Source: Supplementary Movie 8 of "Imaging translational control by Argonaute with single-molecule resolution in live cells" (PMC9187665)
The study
The authors image single reporter mRNAs in living human U2OS cells to ask how Argonaute2, the protein guided to mRNAs by microRNAs, affects their translation and location. Most experiments tether Argonaute2 artificially; here the reporters instead carry natural microRNA response elements (MREs).

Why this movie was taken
It compares two reporters in the same cell. One encodes FLAG-tagged KDM5B and has three intact miR-26-5p MREs (label "smFLAG-miR"); the other encodes HA-tagged KDM5B with those MREs mutated ("smHA-MUT"). Green: Cy3 anti-FLAG Fab, marking FLAG protein. Blue: GFP-tagged anti-HA Frankenbody, marking HA protein. Red: JF646 HaloTag-MCP, marking mRNA of both reporters. A green or blue spot on a red spot indicates an mRNA being translated; KDM5B is a nuclear protein, and the probes also bind finished protein. One cell, one merged view in the frames seen; whole-cell Z-stacks, one volume every 2 s, about 40 s in total, clock printed. Scale bar 10 µm.

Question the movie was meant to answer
Can translation of each reporter be followed at single mRNAs in one cell, and how do the FLAG and HA signals at mRNAs look?

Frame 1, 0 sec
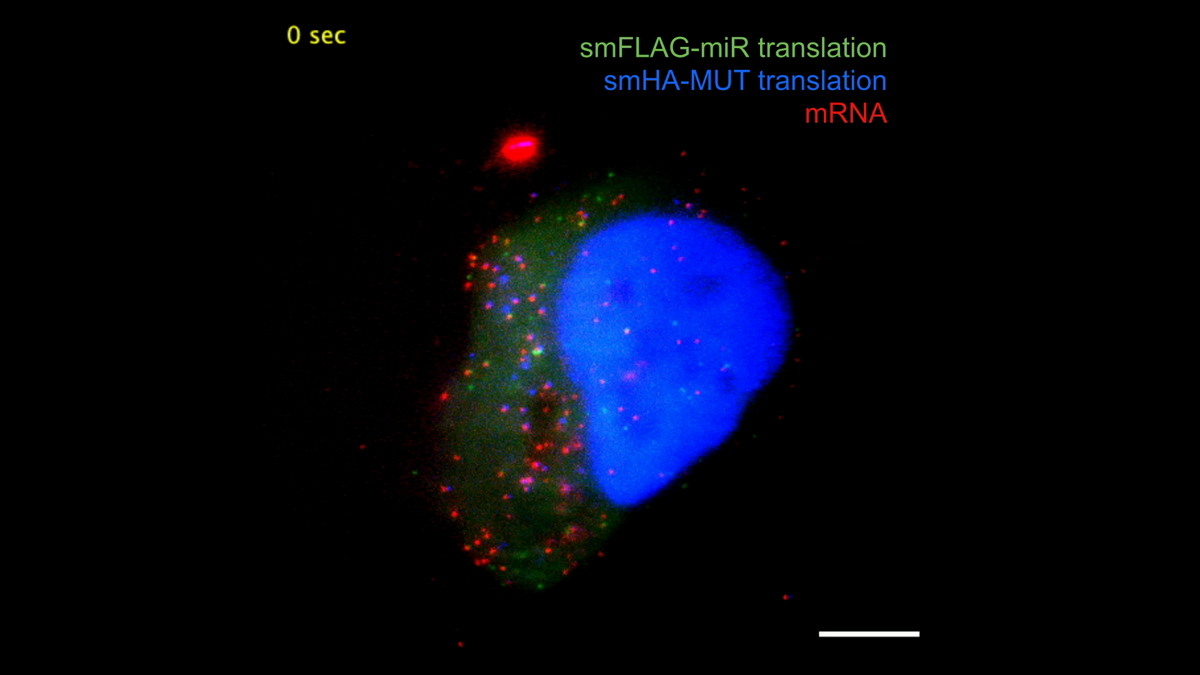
This U2OS cell makes two reporter mRNAs that both encode KDM5B but carry different tags and different microRNA sites. As a ribosome translates either one, the epitopes emerge early and bind their probe, anti-FLAG Fab or anti-HA Frankenbody, so an mRNA with several ribosomes becomes a two-signal spot. Finished proteins leave, and KDM5B carries its bound probe into the nucleus. In other work, microRNAs guide Argonaute to intact sites, where translation is repressed first and the mRNA decays later (PMC8931058); the mutated sites should escape this.

At the start, HA-KDM5B has evidently been made for some time: Frankenbody fills the nucleus far more brightly than the cytoplasm, dimmer in patches that are probably nucleoli. Fab fills the nucleus too and spares the same patches, but it is only about 1.3 times brighter there than in the adjacent cytoplasm. Either little FLAG-KDM5B has accumulated or unbound Fab hides it. About a hundred single mRNAs dot the cytoplasm. Many carry HA signal, consistent with translation of the mutant reporter; fewer carry FLAG. The brightest FLAG spot, beside the nucleus, is centred about 0.3 µm from the nearest MCP spot, which carries HA, so its own mRNA is not clearly resolved. Others show neither and are probably silent, but MCP cannot reveal which reporter they are. Spots over the nucleus may be nuclear RNAs or cytoplasmic ones above or below it. The imbalance fits microRNA repression, but unequal expression or probe supply could also produce it.

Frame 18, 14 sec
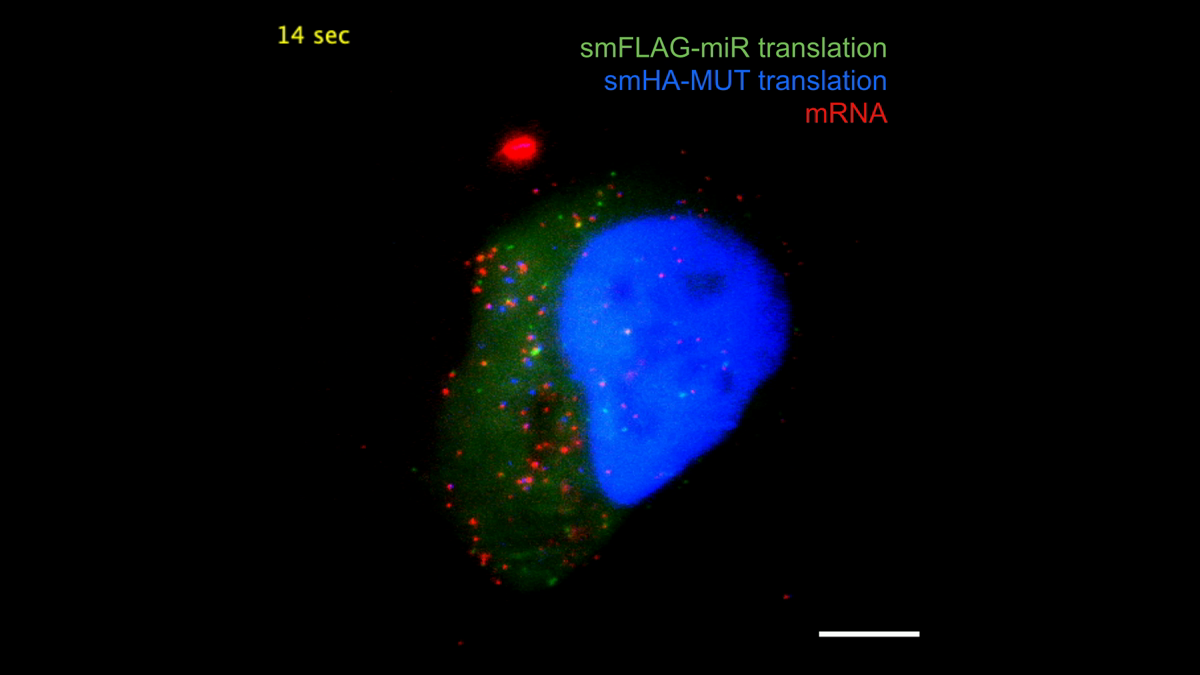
Individual mRNAs keep their translation signals over these 14 seconds, as expected because KDM5B is over 1,500 amino acids long: at about 5 amino acids per second, a rate used to model this reporter, a ribosome stays on it for around 6 minutes (PMC10267835). Of 76 cytoplasmic mRNAs that can be followed throughout, 28 carry HA and 9 carry FLAG, against about 4 and 1 expected by chance. FLAG travels with one mRNA near the cell margin for about 1.5 µm, and another near the nuclear rim keeps its FLAG, so both reporters appear to be translated in the same cytoplasm. The brightest FLAG spot beside the nucleus also persists, but it lies against an MCP spot that carries HA rather than squarely on its own mRNA.

mRNAs in the inner cytoplasm barely move, typically 0.1 µm in 2 seconds, perhaps because large polysomes are confined by crowding or attachments, while those near the cell edge move more than twice as far. Several FLAG spots over the nucleus also stay put without clear MCP signal; they may be probe or protein clusters rather than translation sites.

The cytoplasmic HA haze and some HA spots fade. Frankenbody bleaching is the likelier cause, since ribosome run-off should take longer, so this fading is not good evidence of reduced MUT translation.

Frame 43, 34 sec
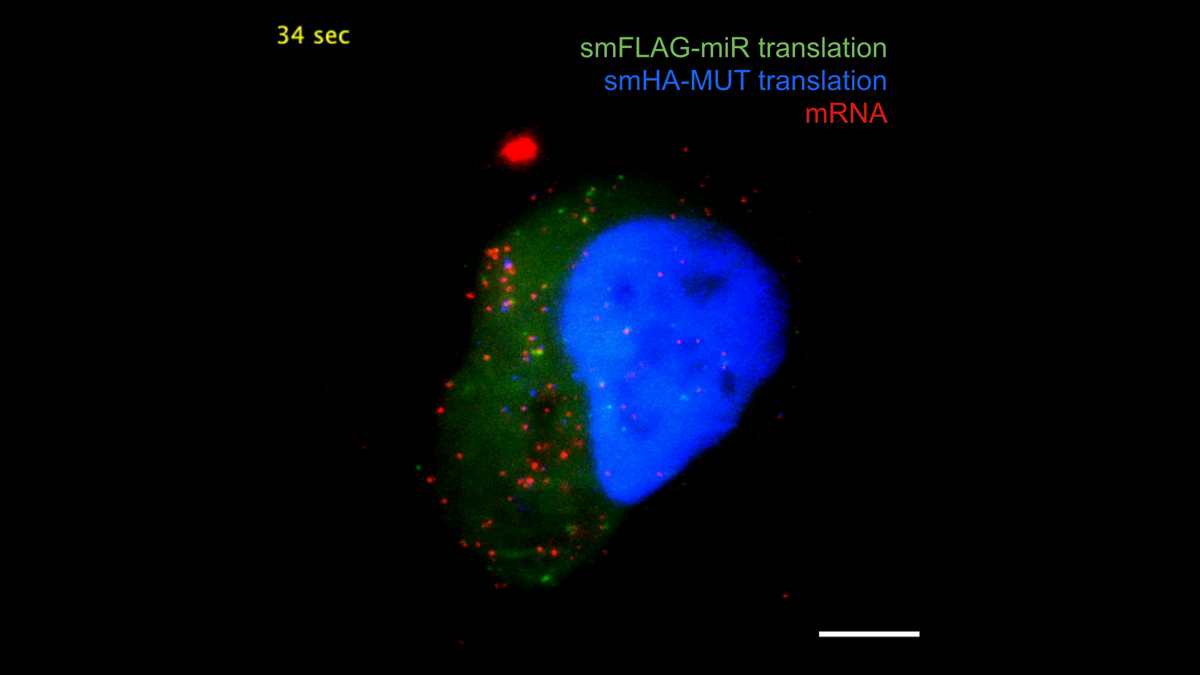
The best-resolved translation sites hold their signals for another 20 seconds, consistent with several ribosomes still working along the long KDM5B message. The bright FLAG spot beside the nucleus stays against the HA-bearing mRNA, and the mRNA near the nuclear rim keeps its FLAG. HA remains on about a quarter of the cytoplasmic mRNAs that can be followed, FLAG on about a tenth. The two reporters can thus be followed side by side. One mRNA at the cell margin loses its HA between about 18 and 26 seconds while its MCP signal stays: nascent chains may have been released, but bleaching or a separating HA particle could look the same.

The weaker HA spots keep thinning. HA also falls in the probable nucleoli, and debris outside the cell loses its HA-channel signal, so bleaching explains much of the fading; most of the nucleus is too saturated on display to show it.

mRNAs near the cell edge shift by a micrometre or more, whereas many perinuclear ones stay put. Released polysomes would move more slowly than bare mRNAs, but silent perinuclear mRNAs also linger, so local confinement must matter too. MCP spots over the nucleus shift about 0.1 µm in 2 seconds, like mRNAs of the inner cytoplasm, while a few isolated spots outside the cell shift half that or less. Most nuclear-area spots are therefore probably confined RNAs rather than debris on the glass.

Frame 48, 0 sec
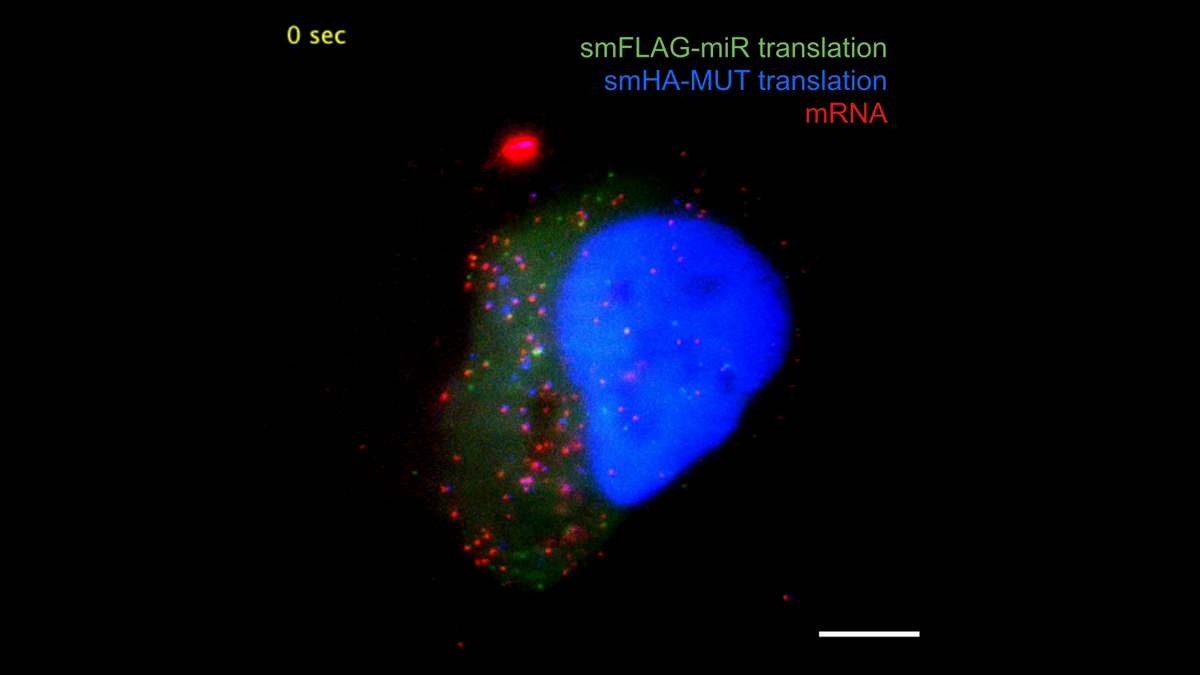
The clock has returned to zero, so the movie is replaying: no mutant-reporter mRNA has restarted translation. The replay does allow the first and late states to be compared directly.

At the start, Frankenbody marks about 37 clear cytoplasmic spots, most beside or on mRNAs, against about 22 at 34 seconds, while FLAG beside the nucleus persists in both. The diffuse HA haze falls much further than the spots, almost to the display floor, so the loss of haze exaggerates the loss of translation sites. HA signal also falls where no translation occurs: the probable nucleoli and nuclear rim are dimmer at 34 seconds, and debris outside the cell has lost its HA-channel signal. Bleaching therefore explains much of the fading, although release of some HA proteins cannot be excluded.

The opening state is thus the fairer one for comparing the reporters. HA sites outnumber FLAG sites there, which is compatible with miR-26-5p repression but, in one cell, does not establish it.

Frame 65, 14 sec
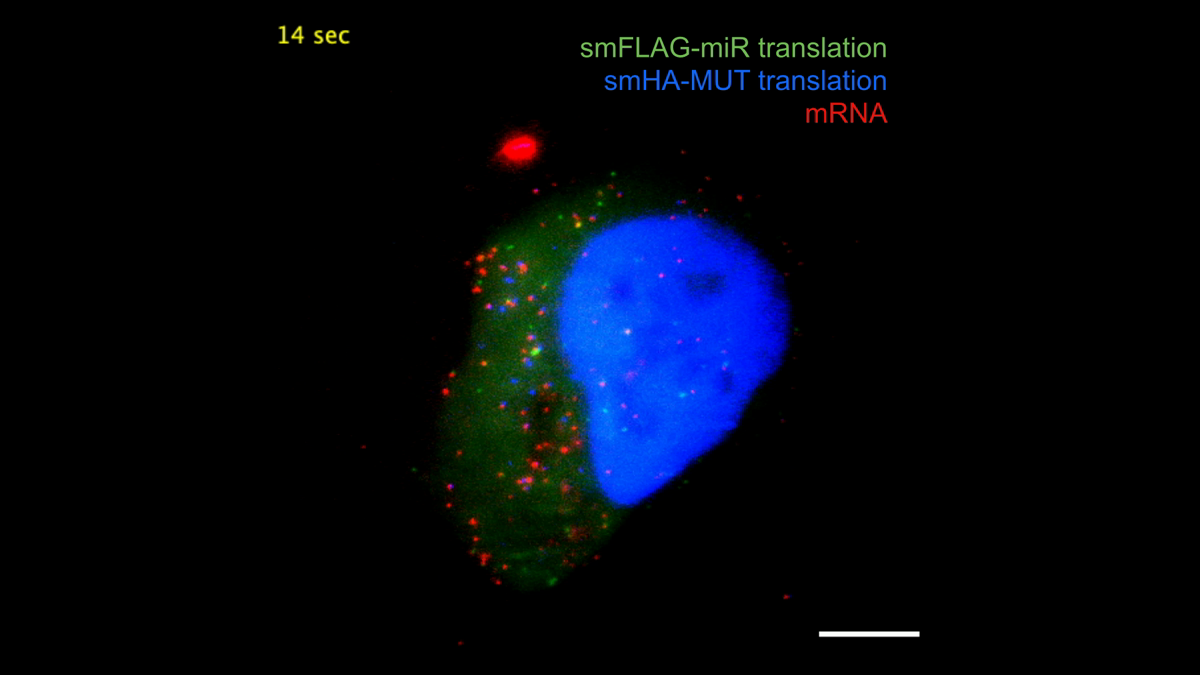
This is the opening 14 seconds replayed, so the cell does nothing new, but the finer time steps help separate translation from probe loss. The diffuse cytoplasmic Frankenbody signal loses about half its visible strength by 6 seconds and then falls more slowly, and the MCP haze dims too, while the Fab haze holds steady. Most HA spots on mRNAs outlast their haze, and the FLAG-bearing mRNA at the nuclear rim persists. Such an immediate drop, across haze not tied to ribosomes, fits bleaching, steepened on display because the haze lies near the black level; run-off along KDM5B should thin sites over minutes. The HA spot against the bright perinuclear FLAG signal also survives, so both proteins remain traceable there.

Not all MCP spots over the nucleus stay in place: one moves about 0.8 µm within the first 4 seconds, then holds to 14 seconds while its neighbours stay put. That hop-and-hold suggests a mobile RNA briefly confined, either in the nucleus or in cytoplasm above or below it, rather than a transcription site or debris.

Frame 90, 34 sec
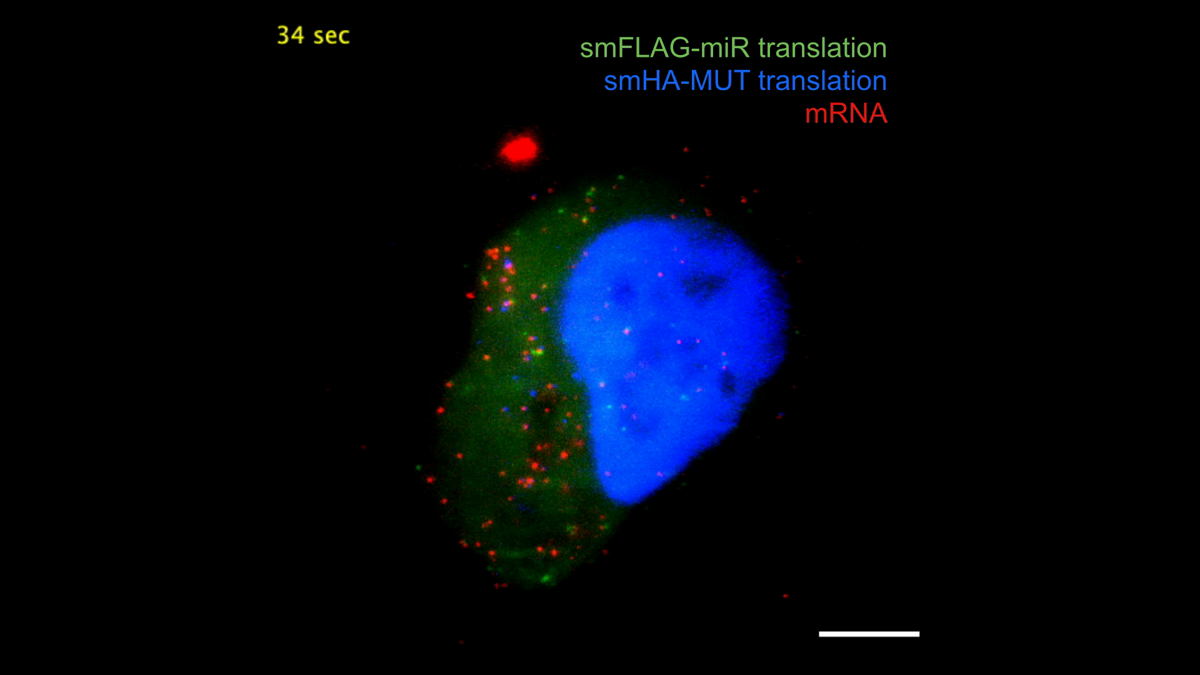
MRNAs that carry their FLAG signal with them provide the strongest evidence of FLAG translation in this replayed interval. The mRNA near the nuclear rim stays nearly still until about 22 seconds, then drifts, ending 0.7 to 0.8 µm away at 34 seconds with FLAG still overlapping. An mRNA near the cell margin wanders over more than a micrometre with its FLAG. Chance overlap with a free FLAG protein would soon separate, so the nascent chains are probably held to the mRNA by ribosomes. Finished protein stuck to the same RNA particle remains possible. Beside the rim mRNA, an HA-bearing mRNA likewise shifts about a micrometre with its HA, whereas one at the cell edge loses its HA as it moves.

The bright perinuclear FLAG spot and the HA-bearing mRNA against it stay nearly in place, so translating mRNAs can be either mobile or confined. This weakens my earlier suggestion that polysome size explains the stillness of perinuclear mRNAs. Apart from that one HA loss, whose cause is unclear, neither reporter visibly starts or stops translation, and the movie cannot show how microRNA repression changes over time.

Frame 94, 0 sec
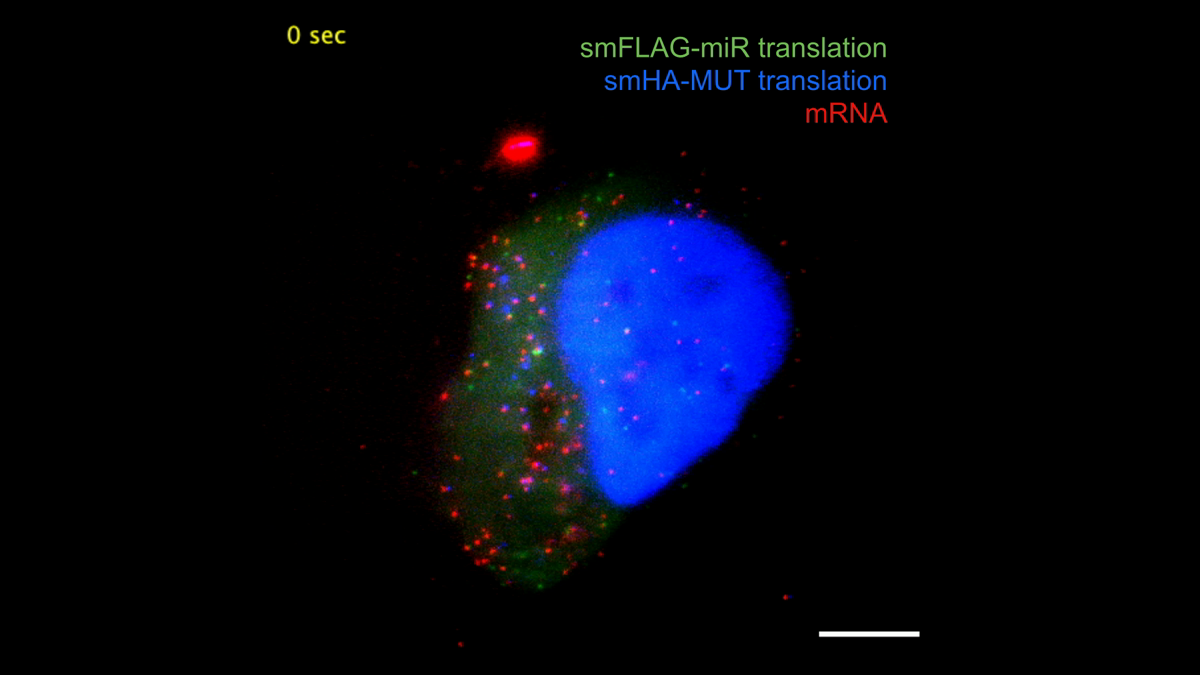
The movie has looped again, so the return of HA signal marks the starting state, not renewed translation of the mutant reporter. Comparing the two ends of the sequence again shows HA on or beside more cytoplasmic mRNAs early than late, while FLAG persists beside the nucleus, as expected if Frankenbody bleaches.

HA spots lie about 0.2 µm from their MCP spots, in the same direction across the cell. Debris outside the cell shows a similar offset, so this is imperfect channel alignment and does not mean the protein has left its mRNA. FLAG shows no such shift. Allowing for it, the HA beside the bright perinuclear FLAG spot sits on the MCP spot, and the FLAG is displaced from it by about 0.3 µm. That FLAG may belong to a second, unresolved mRNA, or to a protein cluster.

Two MCP patches over the nucleus, broader than single mRNAs, keep their places but the brighter one loses more than half its signal by 34 seconds, while single MCP spots there lose only about a fifth. They could be transcription sites, with several nascent RNAs clustered together, but bleaching alone would not dim them so much more than single RNAs, so RNA release or a change in focus may contribute.

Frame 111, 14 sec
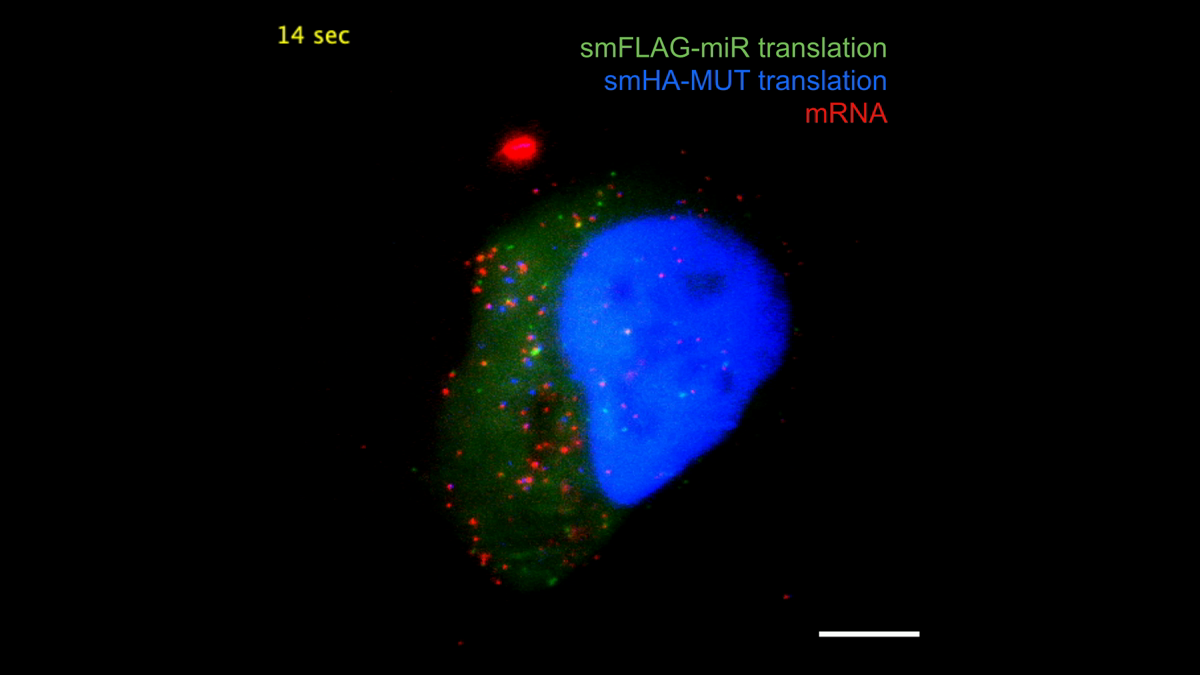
This is the opening 14 seconds again, so no new translation is under way, but the replay brings out one more candidate site. Near the middle of the nuclear outline, an MCP spot overlaps FLAG signal throughout and barely moves, unlike the FLAG-only spots noted there before. Ribosomes translate in the cytoplasm, so this is probably a smFLAG-miR mRNA in the thin layer above or below the nucleus. A nuclear RNA overlapping a FLAG-KDM5B cluster would look the same in this view.

The cytoplasm looks increasingly dominated by FLAG, but mainly because the Frankenbody haze is bleaching while the Fab haze persists; it does not show derepression of the miR-26 reporter. At the far tip of the cytoplasm, a FLAG spot without clear MCP flares at about 6 seconds and then dims. That is too fast and brief to call a translation burst; a probe or protein cluster is likelier. FLAG alone therefore does not identify a translating mRNA.

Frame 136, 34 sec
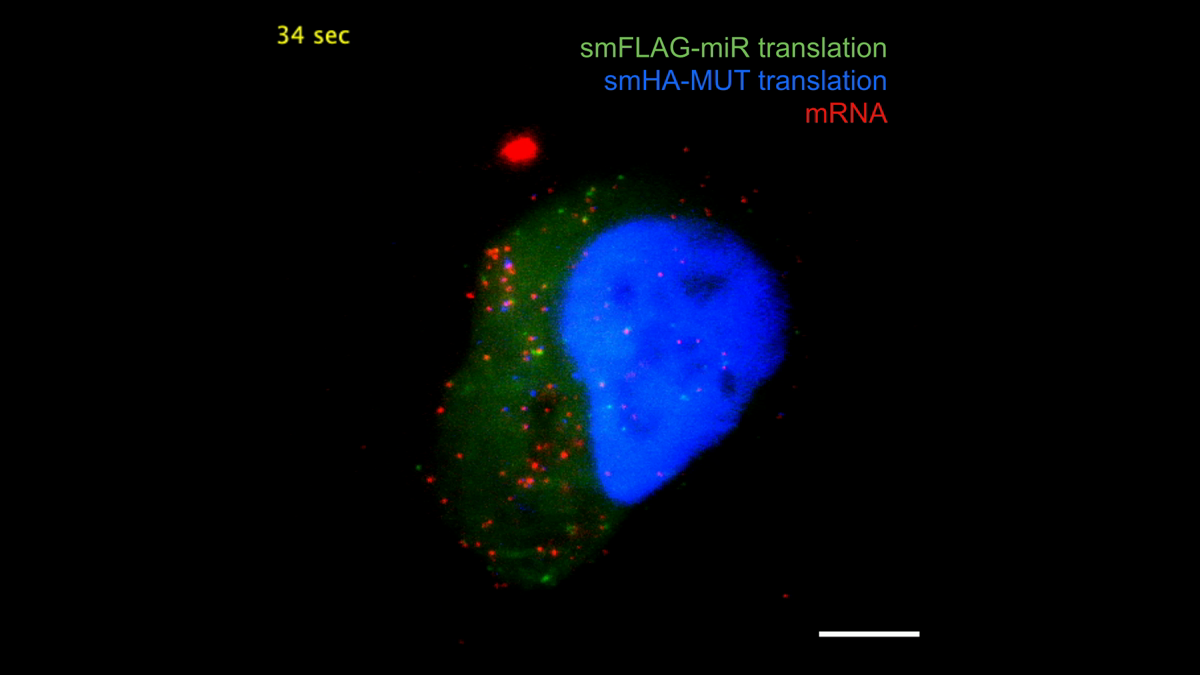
This is the same 20 seconds replayed, so no new translation is under way, but the positions of the mRNAs say more about where each one is free to move. Several MCP spots beyond the visible Fab haze, both past the far side of the nucleus and along the opposite margin, change position between time points, while a few isolated spots farther out stay fixed. The moving ones are probably mRNAs in thin lamella, where there is too little cytoplasm for the haze to show, and the fixed ones are debris. The cell therefore extends beyond its Fab outline.

Many of the stillest mRNAs lie around a darker, Fab-poor patch beside the nucleus. Diffuse MCP signal is not reduced there and is, if anything, stronger, so the patch is not simply empty of fluorescent protein as a vacuole would be; a cluster of organelles is likelier and could supply the local confinement inferred earlier.

The MCP spot over the middle of the nucleus makes a 0.4 µm excursion and returns, with FLAG following it until about 24 seconds. Its FLAG then dims by roughly a quarter and lies less squarely on the RNA by 34 seconds. The long pairing makes a chance encounter unlikely, but whether the pair lies in cytoplasm or nucleus, and whether the dimming reflects protein release or focus, remains unresolved.

